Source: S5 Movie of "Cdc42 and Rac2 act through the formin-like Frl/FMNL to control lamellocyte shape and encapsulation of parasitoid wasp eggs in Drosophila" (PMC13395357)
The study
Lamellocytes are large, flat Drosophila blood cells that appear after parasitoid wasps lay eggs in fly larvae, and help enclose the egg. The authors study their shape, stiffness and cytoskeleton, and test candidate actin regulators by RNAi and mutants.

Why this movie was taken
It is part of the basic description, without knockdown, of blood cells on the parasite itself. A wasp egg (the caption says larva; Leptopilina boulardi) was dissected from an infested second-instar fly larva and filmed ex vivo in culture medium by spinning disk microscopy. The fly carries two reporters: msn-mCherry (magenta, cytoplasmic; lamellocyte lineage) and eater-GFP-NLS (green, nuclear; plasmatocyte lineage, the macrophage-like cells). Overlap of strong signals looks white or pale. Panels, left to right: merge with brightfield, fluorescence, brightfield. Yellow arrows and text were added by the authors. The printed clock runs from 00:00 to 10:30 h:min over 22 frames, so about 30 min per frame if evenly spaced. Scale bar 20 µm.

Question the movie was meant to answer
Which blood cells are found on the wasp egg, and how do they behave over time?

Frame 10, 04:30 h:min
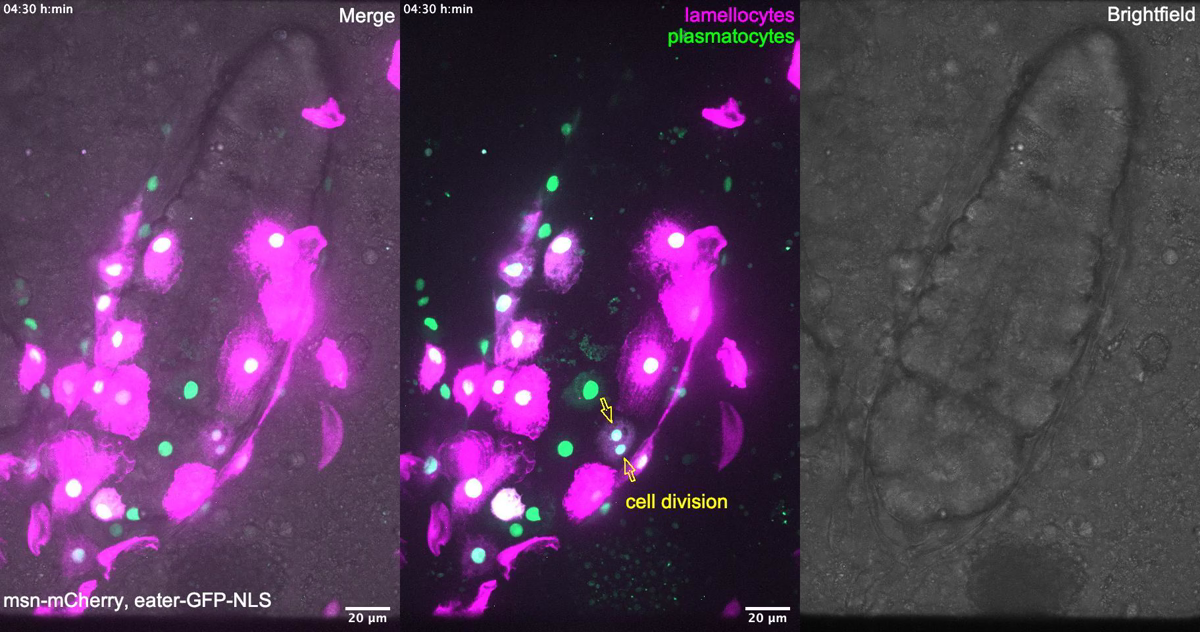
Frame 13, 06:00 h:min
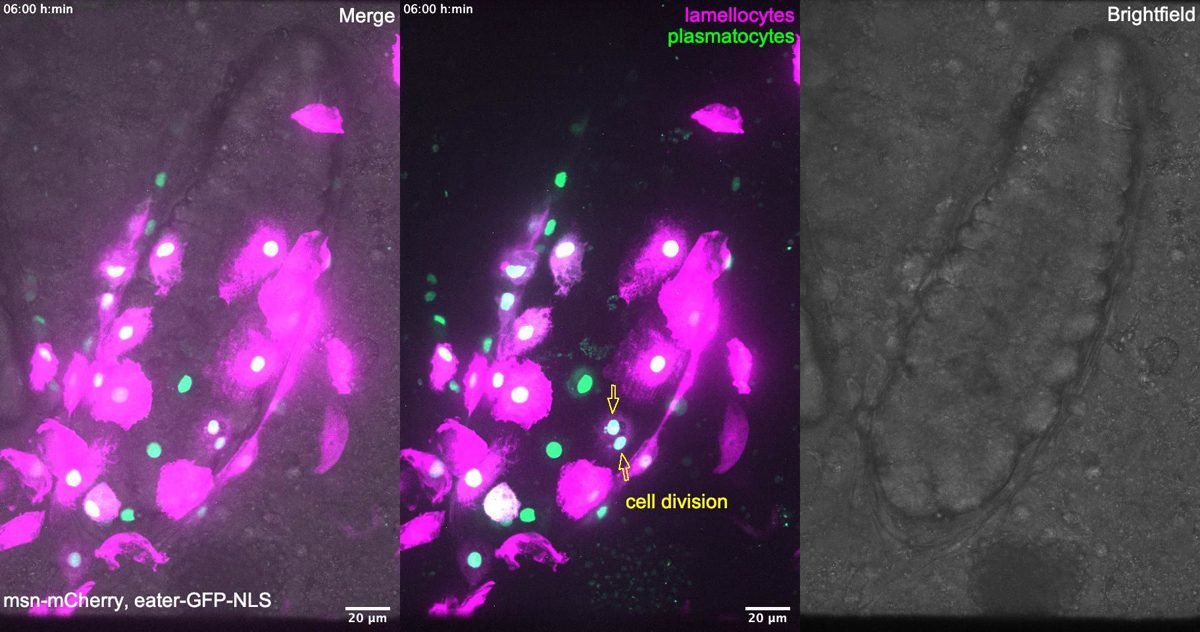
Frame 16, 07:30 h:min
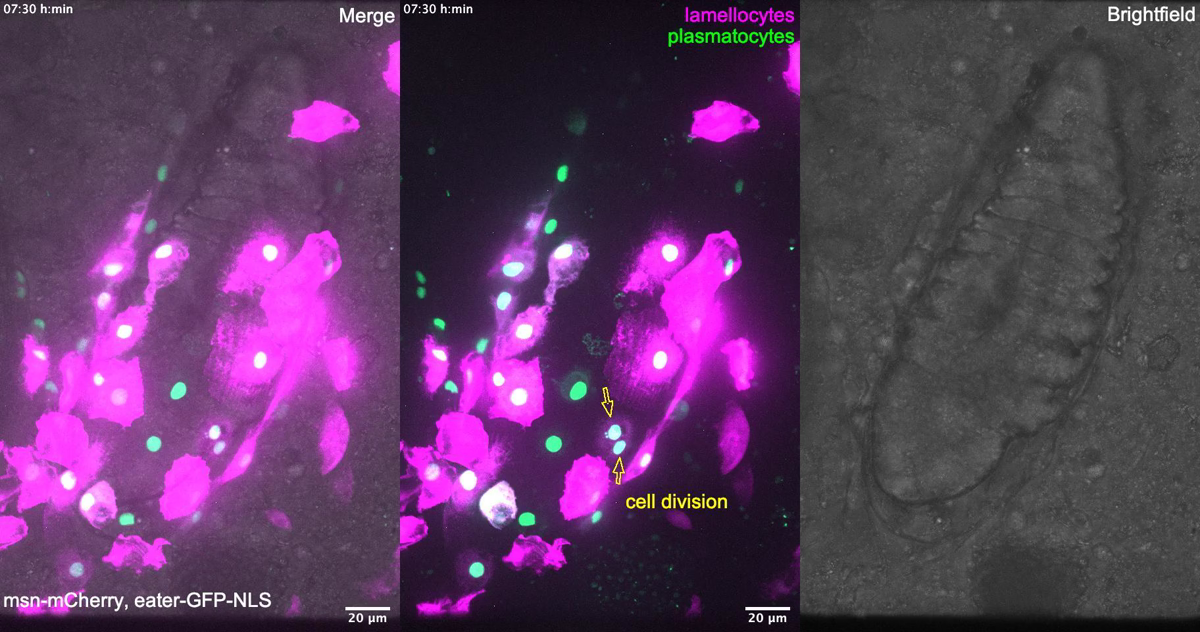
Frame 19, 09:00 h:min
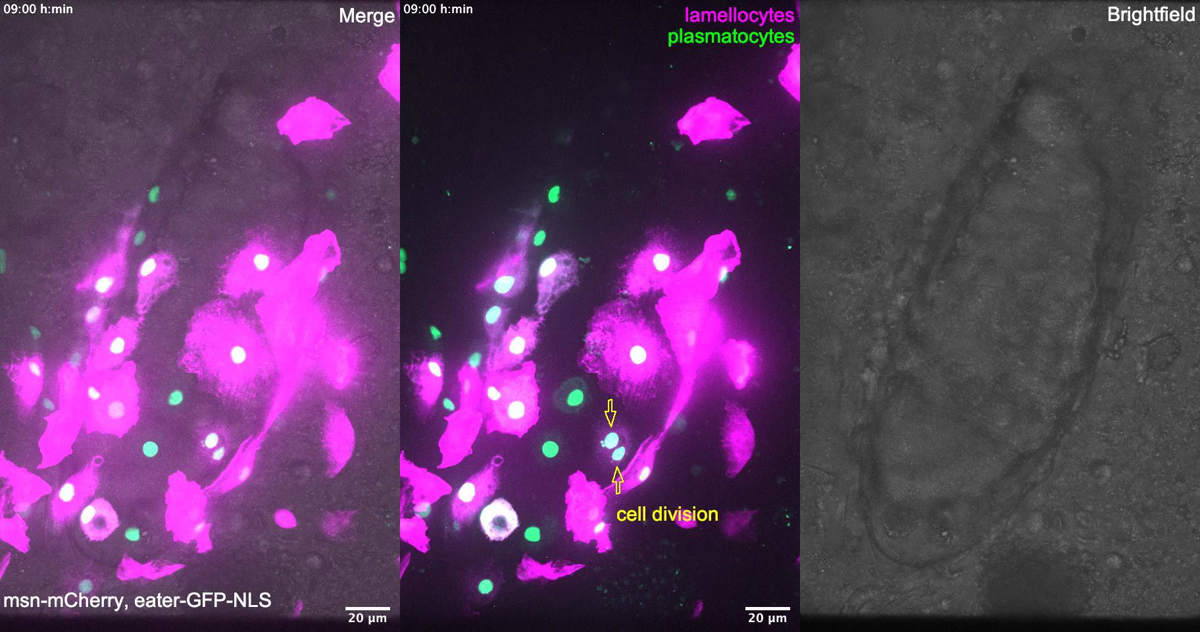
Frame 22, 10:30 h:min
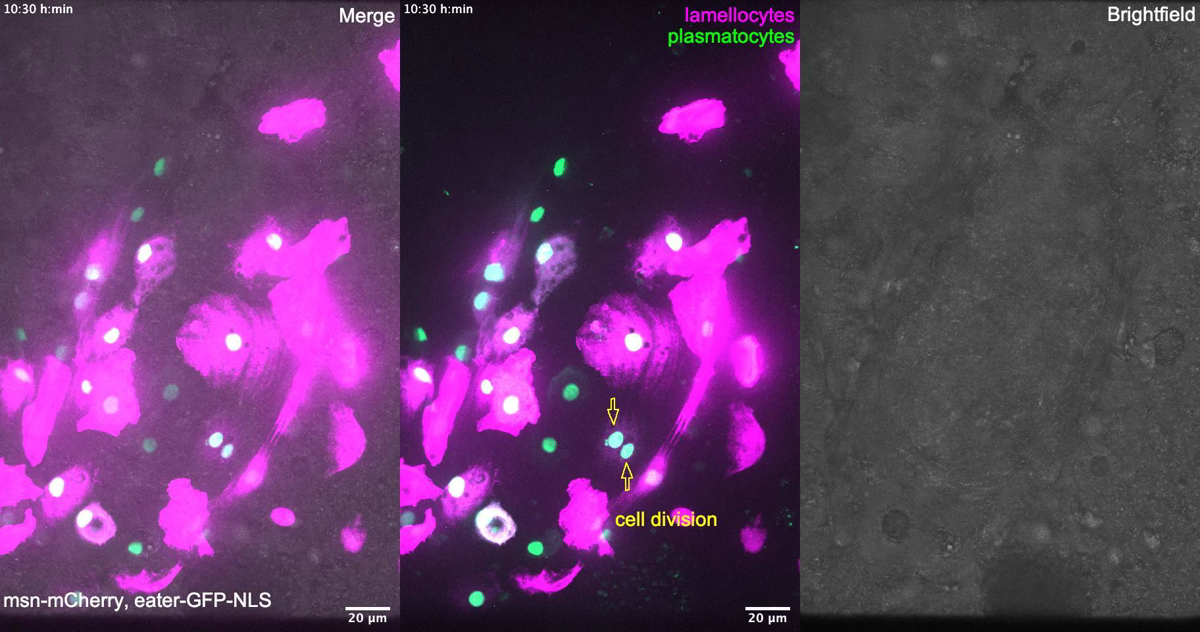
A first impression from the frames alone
Nuclear division on the parasite is followed by about 6.5 hours of paired nuclei, as in a binucleate cell. Seen: GFP disperses at 03:30, two nuclei are present by 04:00, they draw closer, then stay adjacent in one faint msn halo to 10:30. The authors label this cell division, but no cleavage is visible. Inference: cytokinesis may fail or be skipped, giving a binucleate cell. Known: polyploid and binucleate cells are common in tissues that make large cells, so this could be a route to large lamellocytes, or a phototoxic error. Closely attached daughters remain possible.

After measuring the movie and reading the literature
Blood cell on parasite divides nucleus, perhaps not cell
In one filmed case, a fly blood cell sitting on a wasp egg went through mitosis and then kept two unequal nuclei side by side for 6.5 hours; the film shows no split between them but cannot rule one out.

The test that would decide this, a membrane or midbody marker between the nuclei, does not exist in the movie, and the count is one cell in one movie.

A fly blood cell on a wasp egg carries the plasmatocyte nuclear marker and weak lamellocyte marker. Until 03:00 it has one oval nucleus. At 03:30 nuclear GFP has spread through a rounded cell with a brighter bar across its middle, and at 04:00 two small nuclei are re-importing GFP. This is mitosis. The first reader's description holds with one correction: the nuclei approach only between 04:00 and 04:30 (7.9 to 6.4 um), then keep 6.8-7.7 um spacing. They come to touch because they grow.

Did the cell split? At 04:00-04:30, with leaked GFP still marking the cytoplasm, the profile is one convex shape (solidity 0.88-0.95). Green beside the nuclear axis stays at 0.79-1.22 of its flanks; 7 of 8 lines lie above the 0.46-0.81 of two unrelated touching cells. Nuclear import normally resumes when a furrow is deep or closed (established), so missing cleavage is a fair inference. Against it, green lines between the nuclei do dip later (0.27-0.87 at 8 px), red dips on one side in frames 19, 21 and 22, and nuclear brightness biases both these lines and the control. The control cells themselves lose their border by frames 14-21, so the long pairing the first reader stressed is weak evidence. I put a binucleate cell at 0.5 and attached daughters at 0.45.

Two details were not in the original finding: the nuclei are unequal in every frame (1.1-1.5 to 1 in area), and small GFP-positive bodies stay beside the larger one from about 05:00-05:30. If these are micronuclei, which is untested, they point to a faulty mitosis in a cultured, illuminated cell. The cell does not gain msn signal or spread, unlike a neighbour. Nothing here links the event to large lamellocytes.

The source paper shows this cell in Fig 1F' and S5 and calls it dividing. Its imaged Fig 2 lamellocytes look mononucleate. Other opened movies lack nuclear markers. Division of intermediates on eggs was known (PMC4945071), as are multinucleate anti-parasitoid hemocytes in other drosophilids and incomplete cytokinesis in osteoclasts.

Verdict: a real mitosis with an undecided end. Membrane imaging at 1-2 min intervals and nuclear counts in fixed, unimaged cells would settle it.

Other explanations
1) Completed cytokinesis with daughters staying tightly apposed (about 0.45). For: authors call it division; later green dips between the nuclei; two independently tracked touching cells in this movie come to look like one by frames 14-21. Against: single convex profile and no comparable green dip on 7 of 8 lines in frames 9-10; the halo does not become visibly bilobed.
2) Furrow formed and regressed between frames: a sub-form of the main reading, not resolvable at 30 min.
3) Another cell moving over or fusing (below 0.03). Against: the sole nucleus disappears and two small dim ones grow from the dispersed pool.
4) Nuclear rupture or dying cell (about 0.02). Against: re-import into two ovals and persistence for 6.5 h.
5) Satellites as sharpening or compression noise (about 0.15): halos exist around nuclei, but the dots recur at one site and exceed 200 grey levels in 7 of 8 frames where the peak finder sees them. Blebs or swallowed debris instead of micronuclei remain possible.

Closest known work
Nearest: PMC4945071 (opened). D. melanogaster; plasmatocytes and type II lamellocytes divide on wasp eggs by S/G2/M-Green; mature lamellocytes judged non-mitotic, endoreplication not entirely excluded. Same: dividing intermediates on the egg. What is left as new: the fate of one filmed division (paired unequal nuclei, satellites, no visible cleavage).
PMC10768004 (opened): Zaprionus indianus has multinucleated giant hemocytes and binucleate large plasmatocytes; multinucleation is described as a form of endomitosis, with giant cells said to develop by fusion. Differs: species, cell type; no filmed failed cytokinesis in the passages read.
PMC4751386 (opened, abstract passages): mouse osteoclasts become polyploid partly by incomplete cytokinesis; differs in species and setting.
PMC11090133 (not opened, abstract): hepatocyte endomitosis by late cytokinetic regression.
Title/abstract searches found no binucleate D. melanogaster lamellocytes or hemocytes; a limited search.

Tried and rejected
Brightfield for a furrow: cell not resolved. Off-axis red profiles: fail their own control because touching cells saturate. Off-axis green after frame 10: confounded by nuclear glow, dips that could also be a border. Integrated GFP as DNA proxy: clipped. Second division: the diffuse green cell in frame 1 fades into fragments and does not re-form nuclei. The apparent two-nucleus magenta cell at left is two cells tracked separately from the start, used as a control. Other movies: no nuclear marker.

